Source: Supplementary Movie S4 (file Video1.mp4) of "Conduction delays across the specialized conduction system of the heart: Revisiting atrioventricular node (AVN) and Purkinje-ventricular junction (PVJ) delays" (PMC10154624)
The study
The authors use high-speed optical mapping of perfused, opened New Zealand white rabbit hearts to follow action potentials through the atrioventricular node, Purkinje fibres and the junctions between Purkinje fibres and ventricular muscle.

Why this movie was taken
It images a Purkinje/endocardial region, with a trabecular muscle in the centre of the field if it is Figure 4A, during sinus rhythm. Hearts were stained with the voltage-sensitive dye di-4-ANEPPS and given blebbistatin to reduce movement. The camera has 100 × 100 pixels; junction recordings used a field of about 4 × 4 mm at 2,000 or 5,000 frames/s. Single panel; the colour scale, playback rate and exact processing are not stated, and no clock or scale bar is seen in the frames supplied.

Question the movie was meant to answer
Where does electrical activity appear in this field, and how does it spread over time?

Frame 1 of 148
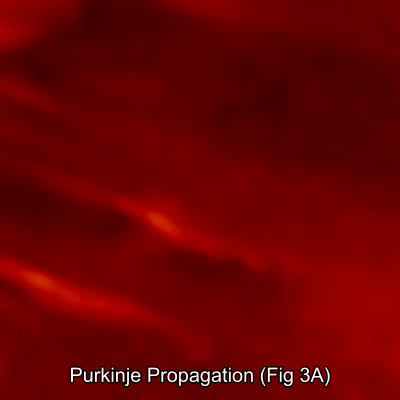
This is the inner surface of a rabbit ventricle, where Purkinje fibres hand the heartbeat over to working muscle. In sinus rhythm, the impulse leaves the atrioventricular node, travels through the His bundle and its branches, and enters the Purkinje network. From other work, Purkinje cells conduct fast because they have large sodium currents and are well coupled by connexin gap junctions. They are insulated from muscle by connective tissue except at their junctions, where a thin strand must supply enough current to excite a much larger muscle mass, often after a delay of a few milliseconds. Di-4-ANEPPS in the cell membranes reports voltage, and blebbistatin blocks myosin so that the tissue stays nearly still while action potentials continue. The experiment asks whether strand or muscle fires first, and along what path.

For now the tissue is probably between beats: no activation front stands out. Two roughly parallel, elongated bundles are brighter than the surrounding endocardium, each with a short, brighter segment. They could be free-running Purkinje strands or edges of a trabecula. Their brightness probably reflects dye content, membrane density and surface relief, not depolarization; only a change over time can show which parts are electrically active.

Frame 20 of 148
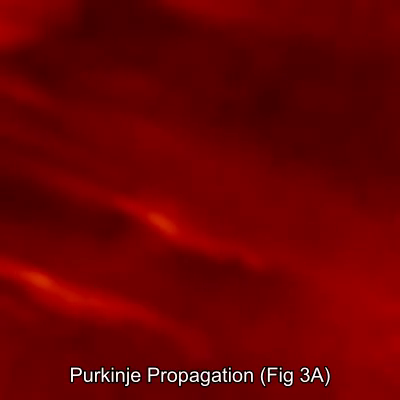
The tissue still shows no activation: neither the two bundles nor the surrounding endocardium brightens in sequence, so no impulse has visibly entered the field. The bright segments keep their place and strength, which supports the earlier reading that they reflect dye content and surface relief. The faint, patchy variation in the tissue beyond the end of the central bundle comes and goes without a direction, so it is noise rather than a wave.

The cells are probably resting between beats. In other work, inward-rectifier potassium current holds ventricular muscle near −80 to −90 mV, while Purkinje cells may drift slowly toward threshold, a change too small to detect here. A steady plateau could look just as still, so only an upstroke will settle it. If each movie frame is one camera frame, this interval lasts only about 4–10 ms, a small part of a heartbeat. The bundles' steady outlines also suggest that contraction is well suppressed, leaving a stable baseline.

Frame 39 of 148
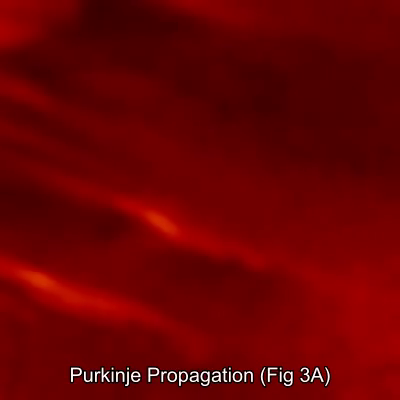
The strand and muscle still show no clear activation, so the field is probably still waiting for the sinus impulse. Both bundles keep their outlines and bright segments, and no change travels along either of them or out into the neighbouring endocardium. The tissue beside the central bundle ends slightly dimmer, but the change is faint and patchy and has no advancing edge, close to the flicker between neighbouring frames. I would not call it a wavefront.

The earlier note looked only for brightening, which was too narrow: in other work, di-4-ANEPPS fluorescence collected at long wavelengths usually falls on depolarization, and recordings are often inverted for display. Since the processing here is unstated, an upstroke could appear either way. The real test is an abrupt change that reaches neighbouring cells in sequence, as gap-junction current brings each to sodium-channel threshold. A slow, weak drift more likely reflects noise or baseline change, though a steady plateau remains possible.

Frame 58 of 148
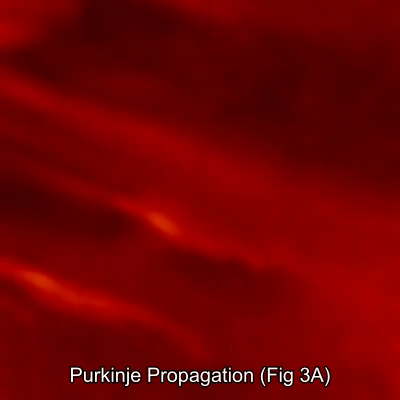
The sinus impulse has probably reached this field, in two weak steps. First, at about frames 41–47, the far corner and the tissue near the far part of the lower bundle brighten faintly, several times more than the earlier flicker; Purkinje tissue bringing the impulse in could do this, though a baseline drift this weak cannot be excluded. Then cells beyond the far end of the central bundle depolarize more strongly, and activation spreads back along the broad band beside that bundle. The signal starts there by about frames 49–50, crests near 54, and by 58 has lit the band's outer margin to the opposite side of the field. This ordered spread suggests gap-junction current recruiting sodium channels cell after cell; it also suggests that depolarization is displayed as brightening.

The band is probably the trabecula, and the central bundle's bright line its edge. If these are consecutive camera frames and the field is about 4 mm, the crest moves at roughly 1.4–3.6 m/s. Rabbit models use 1.8 m/s for Purkinje fibres and 0.6–0.7 m/s along muscle [PMC12089142], so surface Purkinje cells are more likely than the trabecula's own muscle. The lower bundle barely changes, while the central bundle's bright segment rises slightly with the wave.

The far end has already dimmed, perhaps too soon for repolarization on that timescale; filtering that emphasizes upstrokes could explain this.

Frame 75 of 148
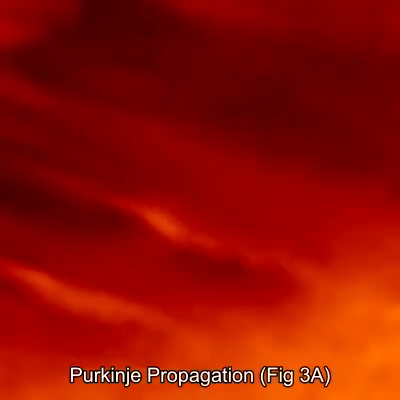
Ventricular muscle is now probably firing, in a second and much stronger activation. The first wave shrank to a thin line along the band's outer margin by about frames 60–62 and was nearly gone by 64–67; a faint rise appeared in the far corner by 70–72, and by 75 a large signal fills the tissue there and along the side beyond the lower bundle. The lower bundle brightens too, though light scattered from the muscle may contribute.

A weak, band-limited signal followed by a strong, broad one fits a thin Purkinje layer leading a thick mass of muscle, so the first wave was more likely Purkinje than muscle. In this study's recording of a branched Purkinje strand, the strand likewise lights before most of the surrounding muscle. The gap between the two onsets, roughly 20–25 frames, would be about 4–13 ms if these are consecutive camera frames, close to the 5–8 ms Purkinje-to-muscle delay used in rabbit models [PMC12089142].

The muscle starts in the far corner and along the side beyond the lower bundle, neither where the first wave finished nor in the band it crossed. This is roughly where the faint rise of frames 41–47 appeared, so a junction probably lies near or just outside that corner. The first signal's fading is too early for repolarization on that timescale, again pointing to upstroke-emphasizing processing.

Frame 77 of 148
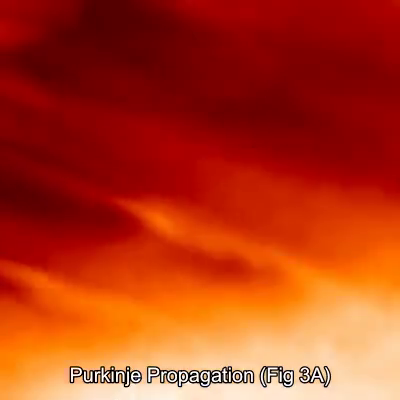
The ventricular muscle is now recruited rapidly over much of the field. The strong signal at the far end intensifies and spreads through the side beyond the lower bundle, then across the tissue between the bundles and partway back along the trabecular band. The outer margin of the band and the near end of the between-bundle tissue still lag, so this is a directional activation, not a uniform flash.

The second rise in the trabecular band matters: membrane just excited by the first wave should still be refractory if these are consecutive camera frames. Two cell populations in the same line of sight, probably thin surface Purkinje tissue over deeper muscle, explain this better than one population firing twice.

If the field is about 4 mm, the apparent advance is faster than typical muscle conduction. Several junctions firing nearly together, activation rising from depth, or scattered light could exaggerate it. The lower bundle blends into the surrounding signal, so its own activation cannot be separated.

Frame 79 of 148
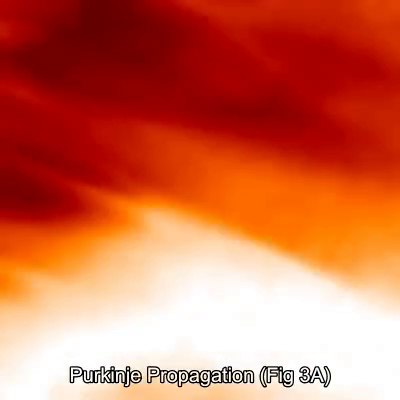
The ventricular muscle between and beyond the two bundles is now strongly depolarized. Activation has filled this tissue up to the central bundle, with the wedge at its near end still lagging, so the front moves diagonally: away from the far corner and the lower-bundle side, toward the near end of the central bundle. It therefore crosses the line of the bundles as much as it follows them.

Excitation meets a sharp boundary along the central bundle. The trabecular band on its other side also rises, but more weakly, with its near end and outer margin behind. A step this abrupt is hard to explain by scattered light alone. It probably marks a cleft or connective tissue that limits side-to-side coupling, leaving the trabecula to be recruited mainly along its length; less dye or active membrane there could also weaken its signal.

Tissue at the far side beyond the trabecula brightens too, across a strip that stays dim, hinting at a separate entry route. The earliest-activated muscle beyond the lower bundle is just starting to dim. If these are consecutive camera frames, that is again too early for repolarization and fits processing that emphasizes upstrokes.

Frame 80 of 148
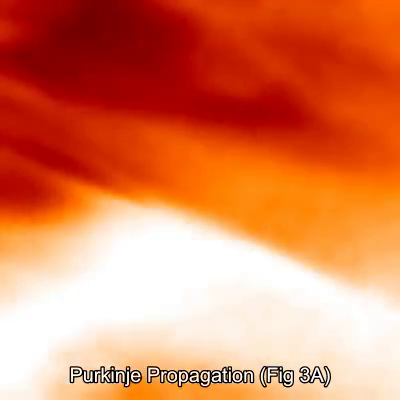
The ventricular muscle between the bundles is completing its upstroke, and recruitment is closing in on the near-end wedge. That wedge is still the least activated part of this muscle, but it shrinks as its margins rise on the sides facing the excited tissue, as expected if neighbouring cells feed it current through gap junctions. The muscle beyond the lower bundle, which fired first, dims further, and the dimming now extends into the between-bundle tissue. Rise and decline therefore sweep the muscle in roughly the same order, which supports a travelling activation displayed through upstroke-emphasizing processing rather than true repolarization.

The step at the central bundle persists: the trabecular band strengthens along its length but stays well below the muscle beside it, consistent with weak side-to-side coupling or less active membrane.

Across the dim strip, the far-side tissue also brightens, most at its far end, with the near end lagging. This strengthens the case for a separate entry route, though a path beneath the surface or outside the field could do the same.

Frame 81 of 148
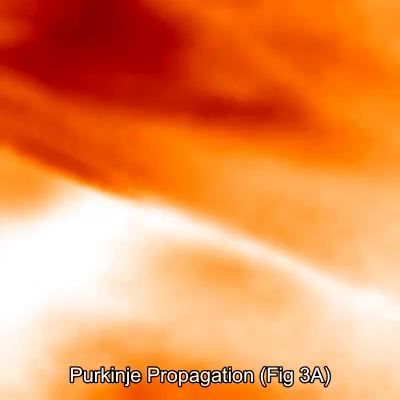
The last poorly activated part of the between-bundle muscle, the near-end wedge, is now firing. Its signal jumps within this one step, leaving only a small lagging pocket at the field's edge. The strongest signal has also moved toward the near end while the muscle behind it dims, so rise and decline are still travelling together. This again fits one wave shown through upstroke-emphasizing processing.

As the wedge fires, the step at the central bundle extends to the near edge of the field. The trabecular band strengthens along its whole length, but the strip just across that boundary remains among its weakest parts near the near end. Current leaking freely sideways should have favoured that strip, so a cleft or poor coupling remains likely, though sparse active membrane is possible. The central bundle's bright line peaks now or one frame earlier, together with the between-bundle muscle rather than with the trabecula, though light from that muscle may dominate what is seen there.

The far-side tissue rises too, still led by its far end, with its near end the least activated part of the field.

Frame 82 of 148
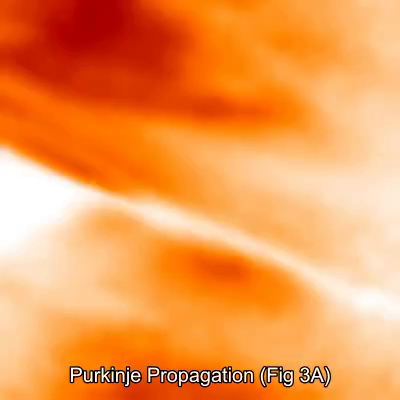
The between-bundle muscle has now finished its upstroke: the lagging pocket at the near edge jumps to full signal, while most of the muscle behind it dims. The wave is therefore probably leaving the field at that end. The decline is patchier than the rise, deepest midway along the muscle beside the central bundle, perhaps reflecting local differences in upstroke speed or active membrane.

The trabecular band is doing the opposite. It keeps strengthening, most at its far end, as its neighbour across the boundary fades. This later timing weakens the idea that sparse membrane alone made its signal weak, and favours delayed recruitment along its own length past a poorly coupled boundary. The strip at that boundary still trails near the near end.

The far-side tissue also brightens from its far end, and the dim strip shrinks toward the near end, so both sides may share a far-end source. The central bundle's line now dims with the between-bundle muscle along its middle and far parts, more slowly than the muscle farther from it. What stays bright is a narrow strip just across it, probably the trabecula's edge joined by light from both neighbours.

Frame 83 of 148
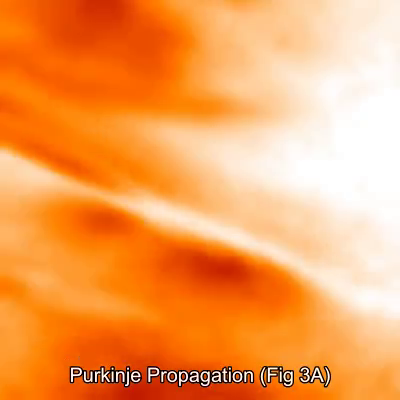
The trabecular muscle is now firing strongly while the between-bundle muscle declines, so the step across the central bundle has reversed along its middle and far parts. The trabecular band reaches its highest signal yet at its far end, as the muscle just across the boundary drops to one of the lowest levels in the field. Sparse membrane alone cannot produce such a reversal; it supports the delayed entry proposed earlier, past a poorly coupled boundary.

At the far end, the bright region now joins the trabecula to the far-side tissue, and the dim strip retreats toward the near end. This strengthens the idea of a shared far-end source over separate entry routes. The far-side tissue's near end rises clearly but still lags.

The near-end boundary strip barely rises, so it may be late or poor in active membrane. The wedge beside it fades just after its peak, again fitting upstroke-emphasizing processing. The central bundle's line keeps falling with the between-bundle muscle, while the narrow trabecular edge just across it stays high, so the functional boundary lies along the bundle's trabecular side.

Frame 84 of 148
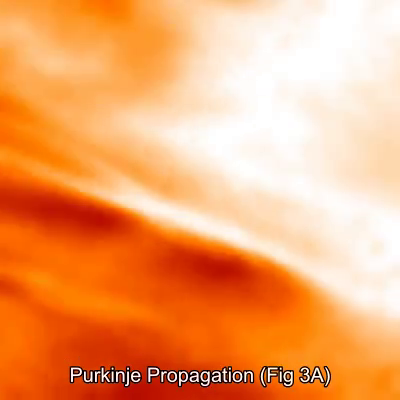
The late-activated tissue across the central bundle is now completing its recruitment while the between-bundle muscle finishes its decline. The near-end wedge drops sharply to one of the lowest levels in the field, and in the same step the boundary strip beside it rises. The reversal across the central bundle therefore now runs nearly its whole length. Because these neighbours change in opposite directions, scattered light is not the main cause, and the strip looks late rather than simply poor in active membrane.

The dim strip outside the trabecula has largely filled from its far end, so it was probably late-firing tissue rather than an inert gap. The far-side tissue's near end jumps too, leaving only modest lagging pockets. Part of the far end just begins to dim as the peak moves on, so rise and decline travel together here as well, supporting a shared far-end source.

The lower bundle stands out again against the fading muscle, as static dye contrast would. The central bundle's line fades with the between-bundle muscle, while the trabecular edge beside it rises slightly with the trabecula, so the two now part company across a very narrow border.

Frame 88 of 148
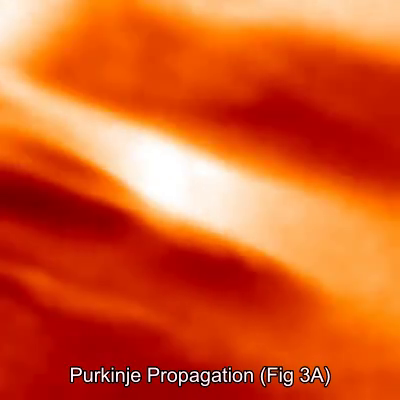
The trabecula is now the last large structure still firing, and its wave is running along its length. The strongest signal shifts from the far end at frames 85–86 to mid-trabecula by 87–88, with decline following behind.

The near half of the trabecula fires in two steps. It reaches a first, slightly lower peak at 85–86, together with the far-side tissue's near end and the near-end boundary strip, dips by 87–88 toward the near edge, and has yet to meet the main wave arriving along the cable. Two layers probably share this line of sight: muscle beneath or around the trabecula that fires with the neighbouring wall, and the cable itself, firing later. This extends the earlier idea of two overlapping populations.

The far-side tissue fades earlier, also from its far end toward the near end, leaving bright pockets at its near corner and outer edge. This leaves the cable as late tissue between two earlier-fading neighbours, as expected of a muscle bundle recruited mainly lengthwise and weakly coupled at its sides. The boundary strip falls before the adjacent trabecula, so it was late relative to the wedge but not the last to fire. The central bundle's line has faded with the between-bundle muscle, leaving the trabecula's edge as the visible border.

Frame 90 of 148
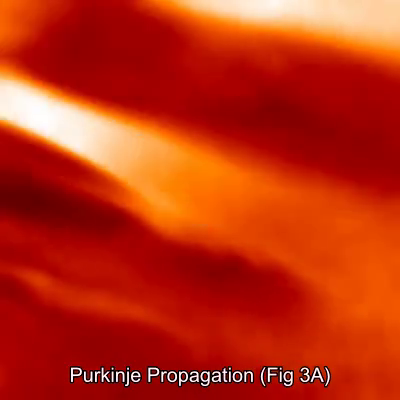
The trabecular muscle is finishing its activation as the impulse runs along its length and nears the near edge of the field. The strongest signal moves steadily from mid-trabecula at frame 88 to close to that edge by 90, giving the near half its second peak, while the muscle behind it dims in the same order. Flanking tissue on both sides falls to low signal, isolating the trabecula as a sharply bordered cable. This further supports lengthwise conduction with weak side-to-side coupling.

The crest retraces the path of the weak first wave, in the same direction and at nearly the same pace, about 32 frames behind it along most of the band. That match does not depend on frame rate or scale. Muscle conducting on its own should fall progressively behind a Purkinje wave: rabbit models use 0.6–0.7 m/s along fibres against 1.8 m/s [PMC12089142]. If these are consecutive camera frames and the field is about 4 mm, this crest moves at roughly 1.3–3.3 m/s after a lag of 6–16 ms. Surface Purkinje cells are therefore probably seeding the muscle at several points along the trabecula; activation rising from depth could look similar.

The far-side near-corner pocket fades, but the outer-edge tissue strengthens again after a small dip, a second rise that makes it another late structure.

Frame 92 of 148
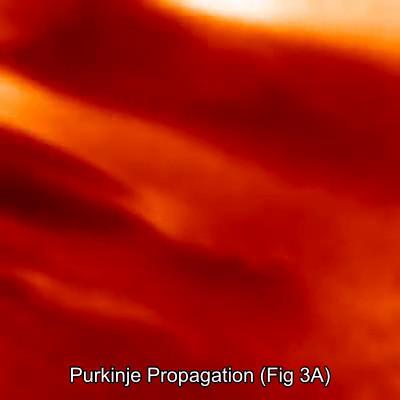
The trabecular muscle has now finished nearly all of its activation: the impulse has probably left through the near edge, where the last strong signal on the cable fades step by step. Along most of the cable the decline follows the order of firing, lowest in its far half and highest toward the near edge. A modest signal lingers beyond its far end, out of that order; deeper layers firing later there, or slower upstrokes, could explain this, though local baseline brightness contributes.

As the trabecula fades, a patch at the central bundle's bright segment stands out again, close to its original place but extending onto the trabecula's edge. Static dye or surface relief is a likely part of it, much as for the lower bundle, with some remaining signal from the edge.

The outer-edge tissue beyond the far-side muscle is now the main active region. Its inner border retreats outward and its peak shifts slightly toward the near end as the farther part dims, so this late wave probably travels in the same general direction while also leaving the field.

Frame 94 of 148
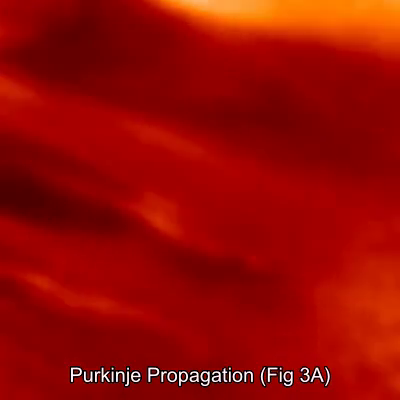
The trabecular muscle has now completed its visible activation, with its near end losing almost all its remaining strong signal in two steps. The cells there have probably not recovered: if these are consecutive camera frames, only about 0.4–1 ms has passed, whereas rabbit ventricular action potentials in other work last well over 100 ms. They are more likely entering the plateau, which upstroke-emphasizing processing hides.

As the trabecula fades, its sharp borders soften and its contrast with the neighbouring muscle shrinks. Much of that contrast therefore came from different firing times, supporting delayed entry past poorly coupled sides. A faint streak left along its outer margin could be slightly later cells or static dye contrast, like the two bundles' bright segments.

The outer-edge tissue is now declining too, more deeply toward the far end, so its wave is probably also leaving toward the near end. The patchy far-end signal fades only slowly, consistent with late deep activation or baseline brightness.

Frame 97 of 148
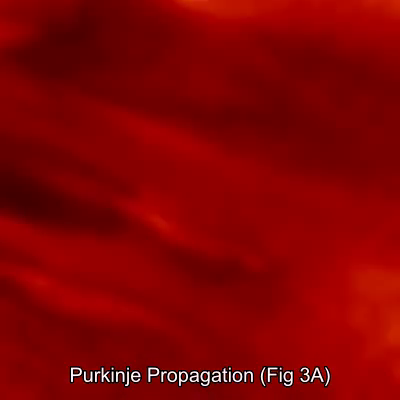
The last visible activation in this field is ending: the outer-edge tissue beyond the far-side muscle loses most of its strong signal, leaving only weak remnants at the margin. No new cells are recruited, so the muscle's impulse has probably passed through the whole field. The cells themselves are probably still depolarized, for the timing reasons given earlier.

The other tissue fades differently. The trabecula, far-end tissue and both bundles dim gently together, without a travelling edge. This looks more like a shared decay of the processed signal than another wave. It could include early repolarization, but a few consecutive camera frames would allow little of that.

The central bundle's bright segment shrinks to a thin line, and the lower bundle dims too, so static dye contrast alone does not set their displayed brightness. The trabecula's outer-margin streak fades with them, which therefore does not identify it as late-firing cells. The far-end patch retreats toward the field edge, still compatible with late deep activation.

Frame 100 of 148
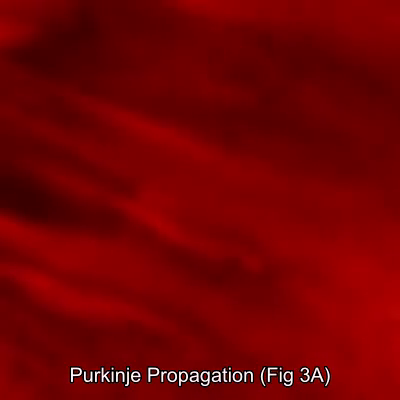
The field is settling after the muscle's activation, and no new cells are recruited. Outer-edge tissue loses its last strong signal, and the far-end patch sinks almost into its surroundings by frame 99. Neither leaves behind a moving edge, so any late activation there has probably ended.

The remaining decline is gradual and widespread, but not perfectly uniform. The near-end trabecula, where the cable fired last, dims noticeably between its outer-margin streak and the central bundle, exposing narrow lengthwise strands. This order suggests that the tail of each region's processed upstroke is still fading, which refines the "shared decay" described in the last note. The strands probably reflect fibre bundles, surface relief or dye content emerging as the activation signal fades; they cannot be identified as Purkinje fibres from this alone.

The muscle is probably still on its plateau, with calcium current helping to hold it depolarized. If these are consecutive camera frames, only about 0.6–1.5 ms has passed, too short for much repolarization.

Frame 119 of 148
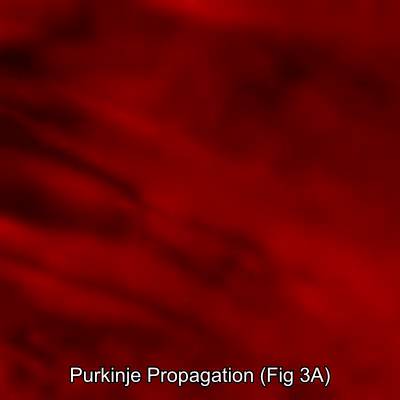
The muscle is between activation and recovery, and no new impulse enters the field. What changes is fine contrast along its fibres: narrow dim bands deepen in the near-end trabecula until about frames 109-113, then partly soften by 119. Others outline the central bundle, whose bright segment fades, and the lower bundle. They stay along existing borders, without a front passing from cell to cell.

The frame 100 note treated such strands as fixed structure emerging as the signal faded, but their strengthening and softening show that this cannot be the whole explanation. Residual contraction is a good candidate: calcium release follows excitation, and myosin that escaped blebbistatin, here or in neighbouring muscle, could shift these edges slightly and create false voltage contrast. Local differences in early repolarization, or a filter undershoot after the trabecula's late upstroke, could contribute.

If these are consecutive camera frames, about 4-10 ms has passed, so most muscle is probably still on its plateau. None of these bands identifies a Purkinje path.

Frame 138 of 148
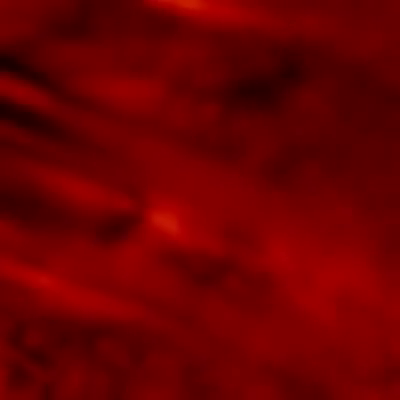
The muscle has probably begun a weak residual contraction while its cells remain depolarized. Changes build slowly and in place: the central bundle's bright segment and the lower bundle brighten again, the outer-edge tissue strengthens, and the dark line beside the central bundle fades as alternating bright and dim bands sharpen across the near-end trabecula. None passes from cell to cell as an upstroke would. Adjacent bands of opposite sign along fibre borders are expected when brighter and dimmer tissue shifts slightly under each pixel.

If these are consecutive camera frames, the trabecula fired roughly 10-25 ms earlier, about when calcium release starts to generate force in other work, and too early for much repolarization. Recovery from a filter undershoot could explain part of the bundles' return toward their pre-beat brightness. It does not explain why some bands keep sinking below their pre-beat level, or why the central bundle's segment rises above its own.

A new Purkinje impulse is unlikely, but uneven early repolarization could contribute. The bright segments' fading and return also means they are not purely static dye contrast.

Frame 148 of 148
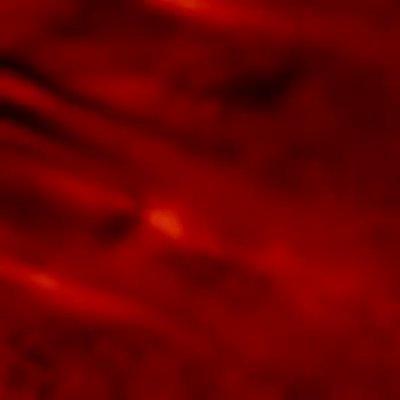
The muscle is probably still on its plateau and developing slight tension, and the movie ends with no new impulse. The dim band along the trabecula's outer side extends lengthwise from the near end, the dim patch in the far-side tissue deepens, and both bundles' bright segments strengthen a little. The broad far-end patch fades slightly. These changes build gradually where they are, mostly along existing borders, so they fit the residual contraction proposed at frame 138. No clear displacement is resolved, however, so uneven early repolarization remains possible.

If these are consecutive camera frames, only 2-5 ms has passed, and full recovery lies beyond the recording. In answer to the study's question, a weak early wave, probably Purkinje, spread from the far end along the trabecular band after a fainter rise in the far corner. Strong muscle activation followed from that corner and the lower-bundle side, moving diagonally toward the near end of the central bundle; the far-side tissue and trabecula followed from far to near, with the outer edge last. The trabecula repeated the early wave's path after a nearly constant lag. The Purkinje-muscle junction itself was not seen directly.

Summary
In sinus rhythm, Purkinje cells carry the impulse quickly across the inner ventricular surface and excite working muscle at junctions, where a thin strand must drive a large muscle mass. The field was quiet until a faint rise in the far corner at about frames 41–47. A clearer but still weak wave then started at 49–50, spread from the far end along the trabecular band by 58, and faded by 64–67; it was probably surface Purkinje tissue. A much stronger activation, probably muscle, began around frames 70–75, about 4–13 ms after the weak wave if these are consecutive camera frames. It spread diagonally from the far corner and the side beyond the lower bundle, ending at the near-end wedge (81–82). The trabecula and far-side tissue strengthened as that muscle faded (82–84). The near half of the trabecula peaked first at 85–86 with its neighbours and again as the main crest ran toward the near end (85–91); the outer-edge tissue faded last (91–100). This fading probably reflects processing that emphasizes upstrokes, not repolarization. Later changes built in place and fit weak residual contraction, although uneven early repolarization and filter recovery may contribute.

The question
Partly answered. Activity first appears faintly in the far corner (41–47), then spreads from the far end along the trabecular band (49–58). Stronger activation enters from the far corner and the lower-bundle side: diagonally across the muscle between and beyond the bundles (75–82), through the far-side tissue and along the trabecula from far to near (82–91), and in the outer-edge tissue, which has a second late rise and stays active longest. The order of regions is clear. Calling the first wave Purkinje and the second muscle is an inference from signal size, extent, pace and timing; no marker separates them. No junction is directly seen. One probably lies near or outside the far corner, and others may lie along the trabecula. Speeds and delays remain provisional without a clock or scale bar.

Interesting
1. Muscle on either side of the central bundle fires at different times: it peaks at about frames 80–82 on one side and 86–90 on the other, and the signal step reverses between 79 and 84. The bundle's visible line peaks and fades with the between-bundle muscle, so the boundary lies on its trabecular side. A cleft or few lateral gap junctions could block sideways current. I am fairly confident of the timing difference, less of its cause. Pacing each side, then staining for connexin-43 and collagen, would test it.

2. The trabecula's strong crest repeats the weak wave's path, direction and pace, about 32 frames (6–16 ms if frames are consecutive) later along most of the band. A lag that does not grow suggests Purkinje fibres seeding the trabecula at several points rather than one distant junction followed by slower muscle conduction. Confidence is moderate; activation rising from depth could look similar. Contactin-2 staining of the same field, microelectrode recordings, or cutting the strand would test this.

3. The trabecular crest may move at 1.3–3.3 m/s (frames 85–91), fast for muscle, for which rabbit models use 0.6–0.7 m/s along fibres [PMC12089142]. Confidence in the absolute value is low because scale and frame rate are uncertain, but its match to the first wave does not depend on either. Calibrated mapping, with and without chemical ablation of surface Purkinje cells, would help.

